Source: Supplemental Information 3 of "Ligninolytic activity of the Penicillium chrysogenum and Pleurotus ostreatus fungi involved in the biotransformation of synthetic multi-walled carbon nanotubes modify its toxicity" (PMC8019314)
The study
The authors grow two fungi, Pleurotus ostreatus and Penicillium chrysogenum, with multi-walled carbon nanotubes (MWCNTs), analyse the nanotubes, and test the material on Caenorhabditis elegans worms for survival and reactive oxygen species.

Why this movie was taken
It accompanies the oxidative stress tests. The caption says the worms are strain CL2166, treated with MWCNTs and seen by fluorescence microscopy at 10x. CL2166 carries GFP with a nuclear localisation signal under the gst-4 promoter, a reporter of oxidative stress. The first frame is an amber transmitted-light view and the last a red-on-black fluorescence view. Unsure: red is not the usual colour of GFP; the paper also used dihydroethidium (DHE), a superoxide probe, on wild-type worms, so the strain or probe filmed may differ from the caption. Dose is not given for the movie (10 µg/mL in the related figure). Single panel; no clock or scale bar; exposure time and frame interval not stated. Many frames are repeats.

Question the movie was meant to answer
Is there an oxidative stress signal in worms treated with MWCNTs, and where in the body?

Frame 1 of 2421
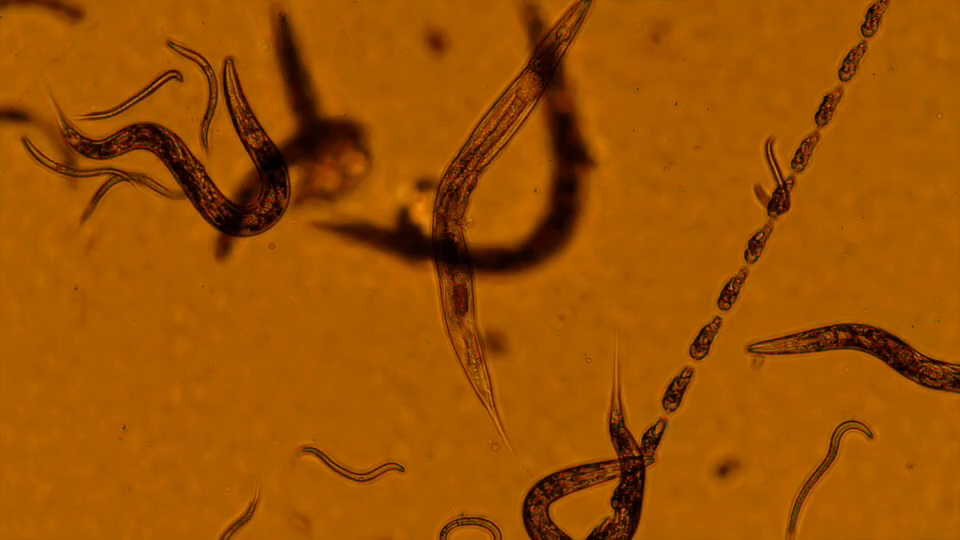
The system is a mixed-age population of *Caenorhabditis elegans*: thick adults lie among slender larvae about a quarter of their length, probably recently hatched. A muscular pharynx normally pumps food into a tube of about 20 intestinal cells, so swallowed nanotubes would meet the gut lining first, while the cuticle limits entry elsewhere.

The experiment asks whether MWCNTs upset redox balance. In other work, oxidants and electrophiles activate the transcription factor SKN-1, which induces *gst-4*, a glutathione S-transferase gene. In CL2166 this raises GFP over hours; one inducer took about 90 minutes to show and 24 hours to peak (PMC5868827). If the probe is instead DHE, it would report oxidation by superoxide and related species more directly.

This transmitted-light view cannot yet show stress; contrast comes from absorption and refraction. Most adults are dark and granular along the trunk, consistent with fat- and granule-rich intestine and gonad. The central adult is unusually clear and only gently curved. Its cuticle and both pharyngeal bulbs persist, but the trunk contents look disordered and a small blob protrudes at mid-body, near where a vulva would lie, so it may be dead or degenerating. The dark plug in its posterior could be gut contents, including nanotubes, or condensed tissue. The tapered bodies in a row beside the looped adult are each over a third of a larva's length, whereas an egg is about a fifth of a new larva, so they are not eggs; I leave them unidentified.

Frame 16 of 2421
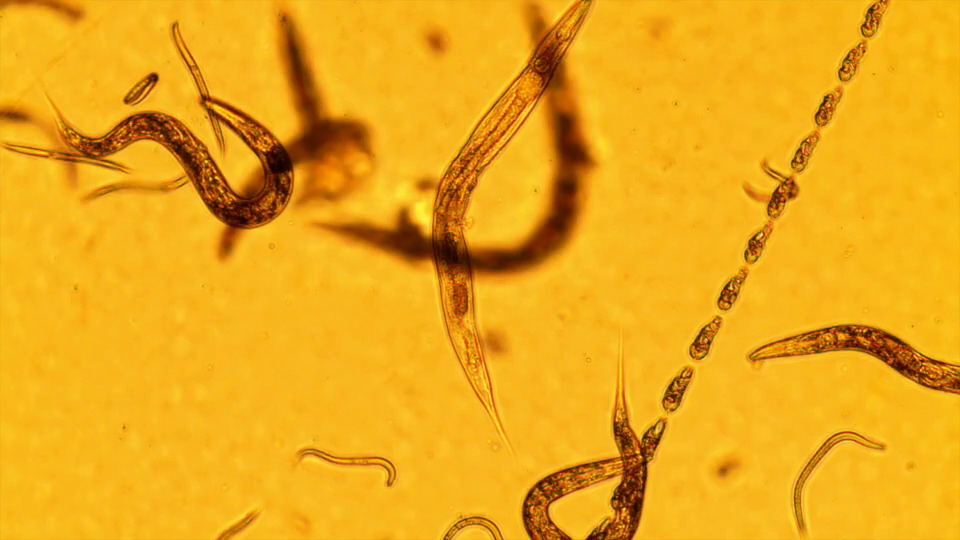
The larvae and at least one adult are alive, with working nerves and muscles: they bend repeatedly while the central adult holds its pose. Larvae reverse or deepen their curves, and the one above the left adult's trunk folds almost double and remains compact. The left adult swings its head inward while its trunk barely shifts, and the adult at the right edge moves its nose slightly.

In *C. elegans* generally, cholinergic motor neurons contract body-wall muscle on one side while GABAergic neurons relax the other, and the pressurised body and elastic cuticle help it recoil. Larval bending without much travel fits thrashing in liquid. Movement does not exclude oxidative stress.

The central adult's stillness strengthens the case that it is dead, though quiescence remains possible. The row of tapered bodies stays fixed, while a thin, probably larval form flexes beside one of them. The whole field brightens, background included, so this is illumination rather than reporter signal.

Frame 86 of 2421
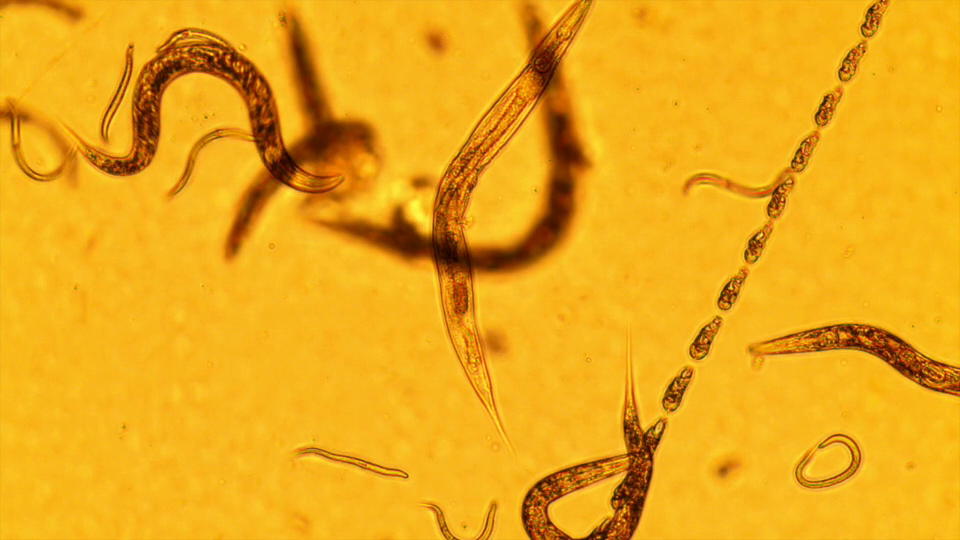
The left adult is sending a body bend along its trunk rather than just swinging its head. Its tight anterior hook opens as the curve behind the head shifts toward the nose, while the arch nearer its whip-like tail deepens and moves to mid-body. This tail-to-head progression resembles backward locomotion, in which, from other work, AVA interneurons drive A-class motor neurons. Because the worm barely travels, a simple change of posture in liquid is also possible.

The larvae keep bending: one below the right-edge adult straightens and then coils into a ring, while another near the lower edge loses its hook. The folded larva above the left adult opens out, so its earlier compact state was temporary. A larva beside the row now extends a long curve, but this does not establish hatching, since it may simply overlap the unchanged row.

The central adult remains motionless, further favouring death. Many animals retain neuromuscular function, but their redox state is still unmeasured in transmitted light.

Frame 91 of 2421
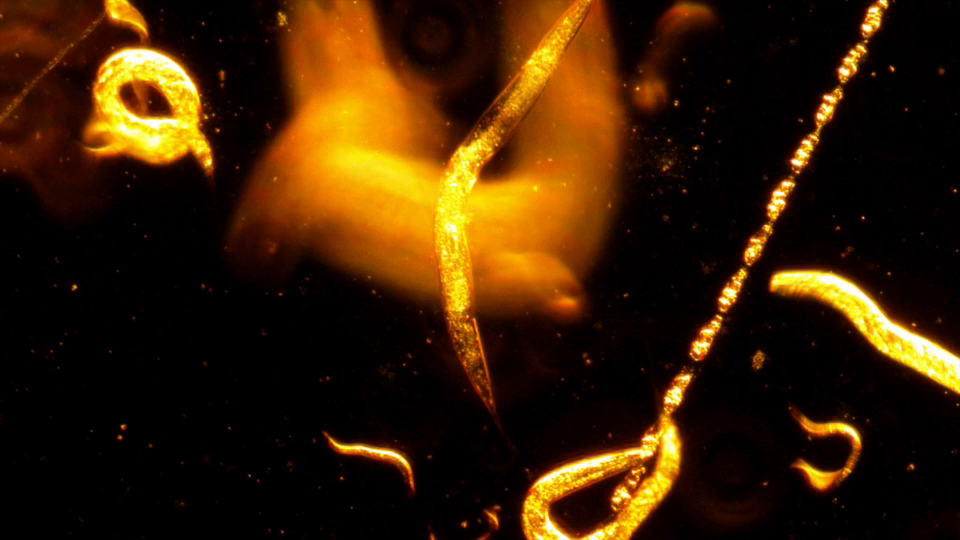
The worms' tissues now light up because they scatter light, probably under dark-field illumination. The switch is abrupt and catches larvae, adults, loose specks and the row alike, whereas *gst-4* GFP would build over hours and mark nuclei. It therefore gives no redox reading.

Scattering comes mainly from granules, in worms probably fat droplets, yolk and gut granules. The central adult, still motionless, has dense granular stretches separated by dark, poorly scattering gaps, which fits internal disruption and supports death. Its posterior plug scatters strongly, so it is granular matter, but nanotube aggregates remain possible.

The living worms have kept bending: the left adult has wound from an open wave into a closed ring, the ringed larva has opened into a hook, and the right adult has swung its head. A probable cut hides the speed and path of these changes. The row now looks linked end to end, which weakens the egg resemblance and suggests a segmented filament or fibre.

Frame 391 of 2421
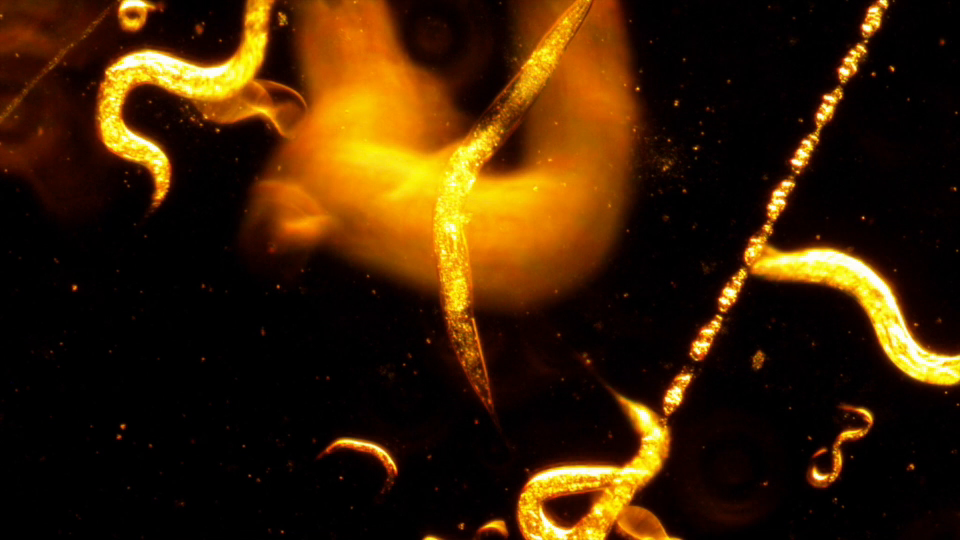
The left adult is now travelling forward, so its nerves and muscles support coordinated locomotion, not just isolated bends. Its blunt, probably head end leaves the ring first, turns across and then up out of view, while the thin tail trails. The outer bend stays nearly in place as the body feeds through it, so each segment repeats the bend of the one ahead with little slip, as in crawling against a surface. In *C. elegans* generally, AVB interneurons and B-class motor neurons drive this head-to-tail wave; the earlier posture resembling backward motion does not describe this phase.

The right adult sweeps its head down, curls it back up and brings its nose to the segmented row, which does not yield. The looped adult's tapered, tail-like end swings out, showing that it is alive too. The larvae keep flexing, whereas the central adult stays immobile, strengthening the case for death. Scattered light still gives no redox reading.

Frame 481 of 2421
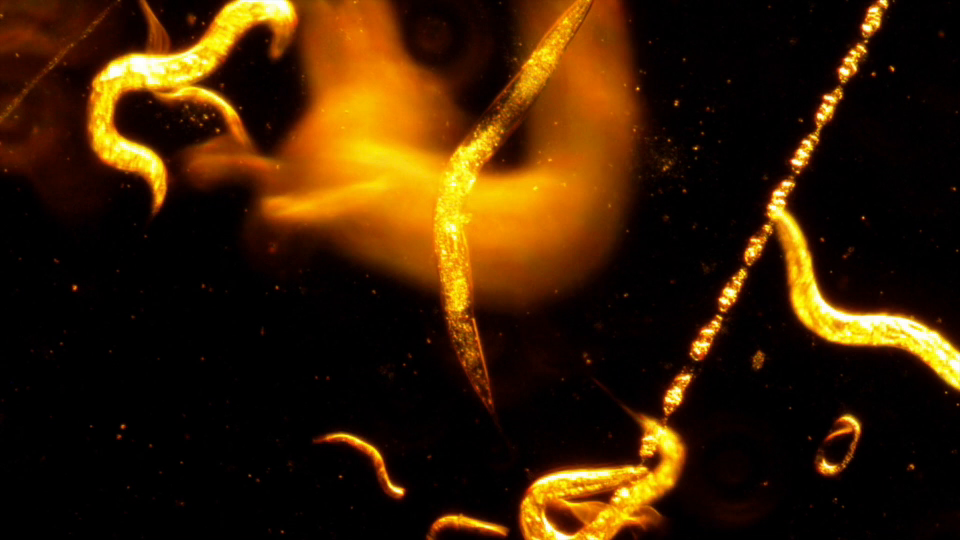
The right adult is sending a bend from head to tail, but its body barely advances. The arch behind its head slides back along the trunk and a new, opposite bend forms in its place, while the nose slips only a short way along the segmented row. In *C. elegans* generally, this direction of wave drives forward movement; here the body probably slips in liquid or is blocked by the unyielding row.

The left adult's forward travel has stalled: its tail stays put and its trunk bends hardly advance, as its front end swings back into view and hooks down. Pauses and head searching are normal in healthy worms, so this need not mean toxicity.

One larva holds its pose, then snaps into a ring; another reverses part of its arc into an S. Larvae near the left adult sharpen and blur as they flex, so they are moving through a liquid layer with depth. The central adult stays still. Redox state remains unmeasured.

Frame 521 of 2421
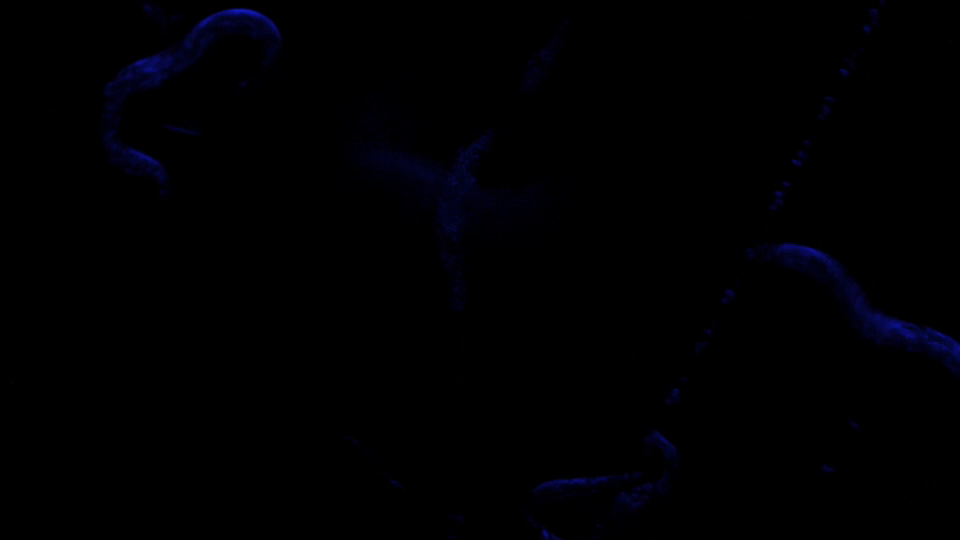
The living adults keep bending while the detection light changes to a weak, short-wavelength signal. The right adult has passed another bend tailward: its former trough lies further back and a new arch has formed behind the head, while the nose slides a short way along the segmented row. The left adult curls its front end further inward and draws its tail slightly forward, a small advance after its stall. The central adult keeps its pose.

Part of the signal could be gut-granule autofluorescence, well known in *C. elegans*, or unoxidised DHE, which also emits at short wavelengths. Scattered excitation light seems likelier, because the inert-looking row shows too and the moving adults are lit mainly along one edge rather than along a central gut. The central adult is dim, with no obvious burst of the gut fluorescence reported around death elsewhere, though an earlier death would fit. Nuclear GFP is not discernible, so this view shows no oxidative stress response.

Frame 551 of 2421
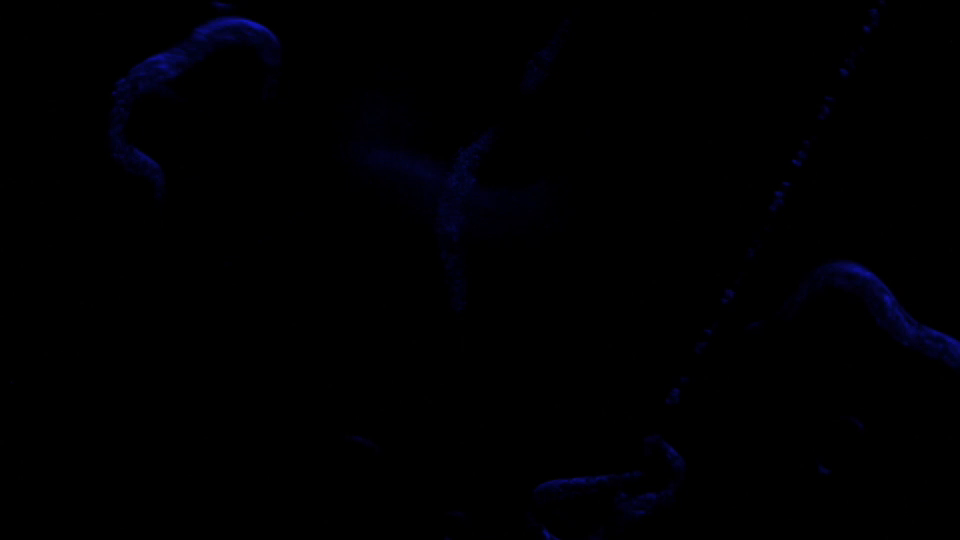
The right adult keeps driving bends from head to tail while its rear trunk stays in place. Its nose pulls off the segmented row, sweeps to the opposite side and reaches back near the row lower down, as the arch behind the head and the following trough slide steadily tailward. Because the row is not restraining the nose when it lifts away, slipping in liquid, or a posterior held in place, explains the lack of progress better than blockage alone. Its extended head is faint, perhaps because the pharyngeal region lacks gut granules, though depth and light angle could also matter.

The left adult rocks its front half and flattens a trunk bend while its tail holds. Larvae shift and flex beside it, whereas the central adult stays still. The signal neither builds nor becomes nuclear, and the row still shows it, so scattered light remains likelier than a redox response.

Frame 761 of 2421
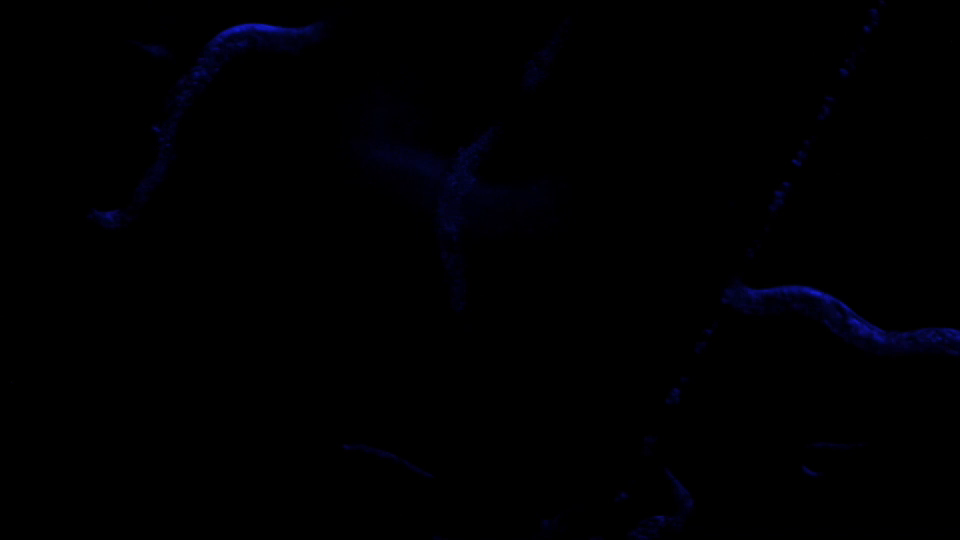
The right adult sends another full bend from head to tail, then its trunk wave nearly stops while its head keeps probing. The trough behind the head deepens and slides back, a new arch replaces it, and the trunk then holds as the nose extends and withdraws. Head and trunk thus look separately controlled, as in foraging pauses known in *C. elegans*. The nose twice reaches beyond the segmented row, so the row is not a wall; the worm probably passes over or under it.

The left adult quickly opens its hooks into a shallow S, then mostly holds it with small front-end movements. The looped adult loses its long limb from view, probably by uncoiling, while the central adult stays still.

The right adult's head is now as bright as its trunk, so its earlier faintness probably reflected depth or light angle rather than missing gut granules. Such rapid, posture-dependent brightness supports scattering, with no sign of nuclear *gst-4* GFP.

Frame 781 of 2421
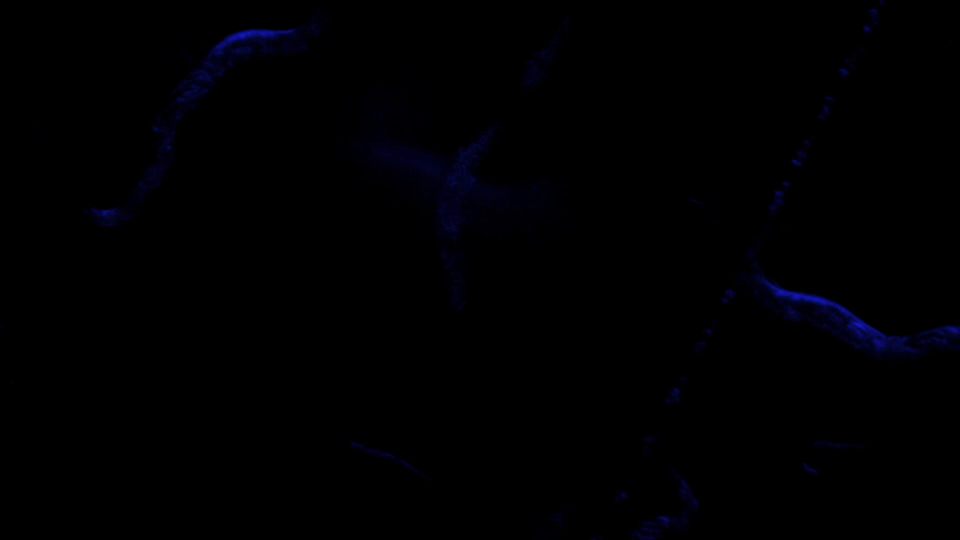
The right adult restarts its trunk wave after the pause. Its head bends to the opposite side and reaches along the segmented row, the arch behind it flattens, and the next trough deepens and slides slightly tailward. The head turn comes with only a slow trunk shift, so the new bend is probably just starting at the front. In other work, stretch feedback helps carry such bends from one body segment to the next. The worm gains almost no ground.

The left adult makes only small adjustments at its two ends and along its trunk. A larva beside it fades and changes position, a thin form appears near the right adult's head, and the larva near the lower edge flattens its arc, so larvae are still moving, some probably through depth. The central adult and the blurred body crossing it stay still.

The right adult's nose turns faint again as it swings, supporting posture-dependent scattering. No nuclear signal emerges, so oxidative stress remains unread.

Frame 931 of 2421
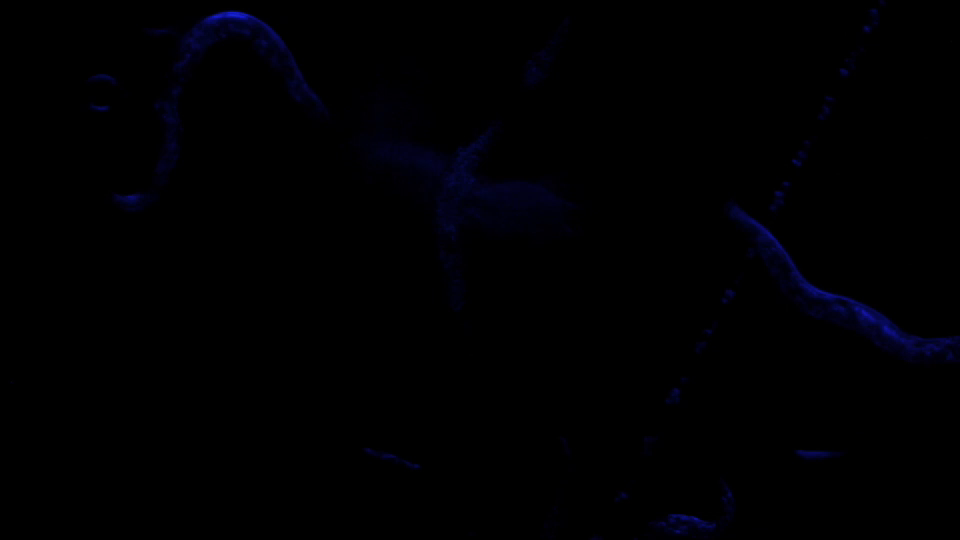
The left adult throws a deep new bend at its front end, while the right adult holds and then suddenly switches its head bend. The left worm's nose swings from outward to down and inward, its front arch tightens and then opens as the nose extends, and its tail is drawn slightly forward, a modest advance. The right worm curls its nose back across the segmented row, slowly uncurls it with the trunk nearly still, then flips it to the opposite side as a trunk bend edges tailward. This hold and quick release suggests that its head muscles switched from contraction on one side to the other, with the trunk following.

A larva probably swims from near the row toward the blurred body, whose widened edge may be that larva overlapping it out of focus. Another, beside the left adult, appears as two facing arcs, probably a coil lit on only two sides, which supports directional scattering.

The central adult stays still, and no nuclear signal emerges.

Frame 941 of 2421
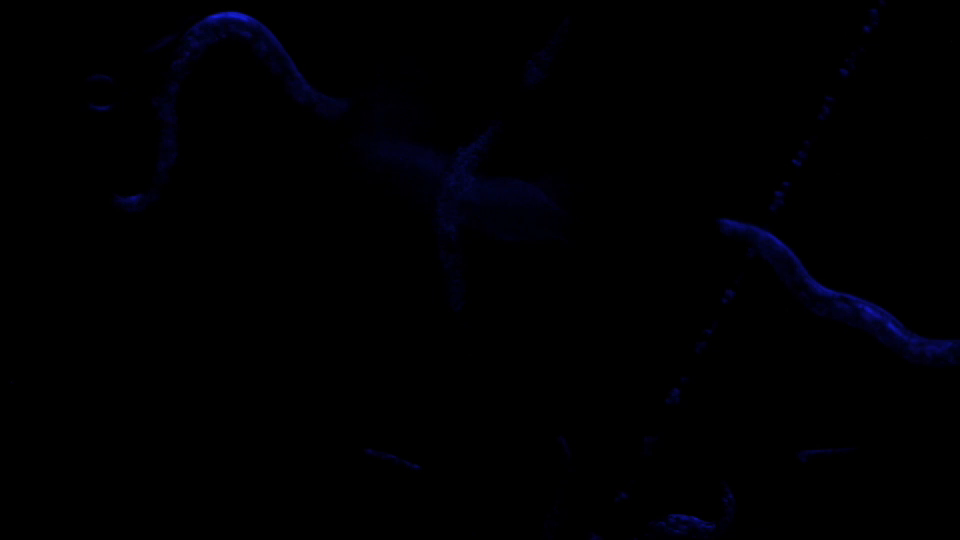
Both moving adults are now bending mainly at the head, while their trunk waves have almost stopped. The right adult's nose turns back across its own axis, forming a fresh shallow arch just behind the head, yet its trunk bends keep their shape. The trunk's contour and internal granules shift together slightly tailward, so this is probably a small passive backward slip rather than a travelling wave. In *C. elegans* generally, separate head motor circuits let the head search while trunk motor neurons hold a posture, which fits the head–trunk split seen earlier. The left adult straightens its front end and swings its nose outward, with its main arch and tail unchanged.

The larva below the right adult flexes, tilting and bending one end into a small hook. The coiled larva's two arcs change in relative brightness, consistent with slight movement under directional light. The central adult stays still. No nuclear signal appears, so oxidative stress is still unread.

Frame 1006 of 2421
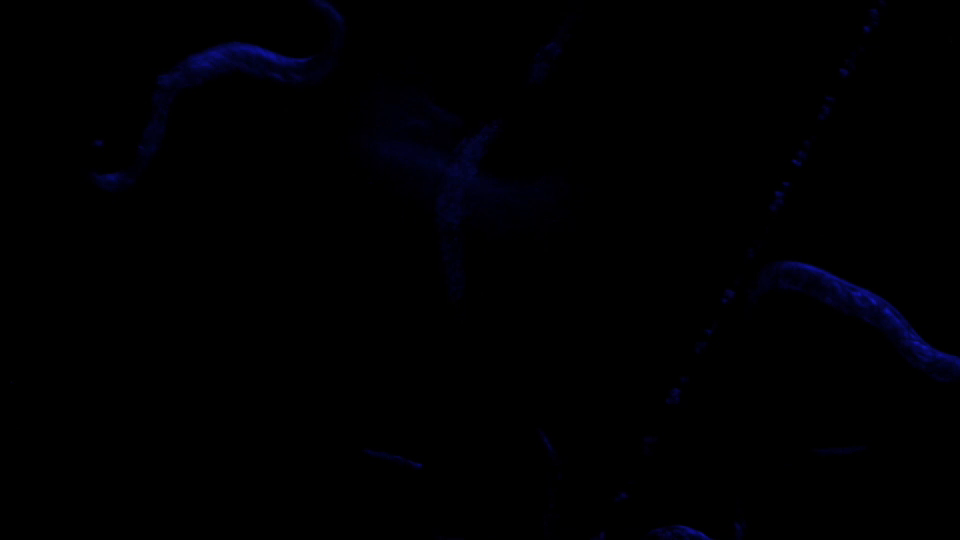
The left adult throws a sharp head bend while its main body arch relaxes. Its front end first extends almost level, then late in the interval flips outward into a hook opposite to that arch. The arch flattens and the tail slides slightly backward. With little grip in liquid, straightening one bend probably pushes the rear out, so this need not be a reversal.

The right adult curls its nose inward and draws it back across the segmented row. The trough along its trunk flattens steadily until two arches merge into one, while the rear trunk shifts little. The trough thus fades largely in place, probably as body-wall muscle on its inner side relaxes and the pressurised body recoils.

The central adult slides toward its own head by about a third of its width without bending, while the row stays put. The slide starts as an out-of-focus larva wriggles across it, so the larva probably pushes or stirs it along; being carried without resisting fits death. That larva, and another that appears late over the blurred body's other limb, explain that body's changing outline: the blurred adult itself keeps its pose. The coiled larva's arcs give way to one spot, so it has changed pose or depth. The looped adult's front end stands up in a new place, showing that its loop has opened.

No nuclear signal appears.

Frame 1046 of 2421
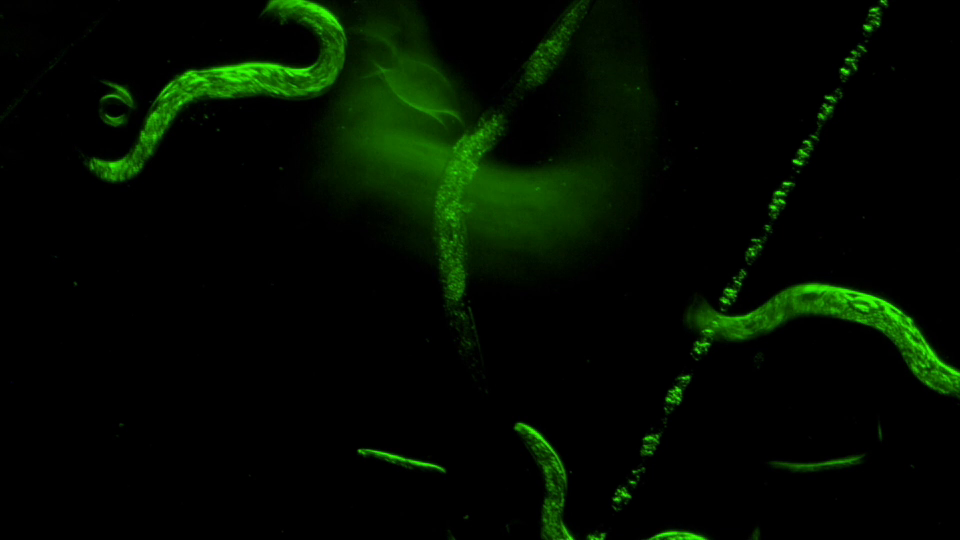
The living adults keep bending as detection switches to what is probably the GFP channel, but the signal still does not report *gst-4* induction. It appears at once and brightens together in adults, larvae, loose specks and the segmented row, which cannot express a worm promoter. The granules that light up in the motionless central adult are the same ones that scattered light under dark field, and the same holds for the row. CL2166 reporter should mark nuclei instead, so scattered or leaked excitation light remains likeliest; weak GFP or autofluorescence could be hidden beneath it.

The right adult uncurls its head across the row, with a new trough behind it, while the left adult deepens its front hook and its tail barely moves. The coiled larva now shows as a nearly complete ring, supporting the partly lit coil reading.

The central adult's bright granular material ends abruptly at the posterior plug, and the tail behind it holds only sparse granules within a persisting cuticle, consistent with tissue breakdown. The looped adult now raises a blunt, probably head end, with its former loop gone, so it has uncoiled and is alive.

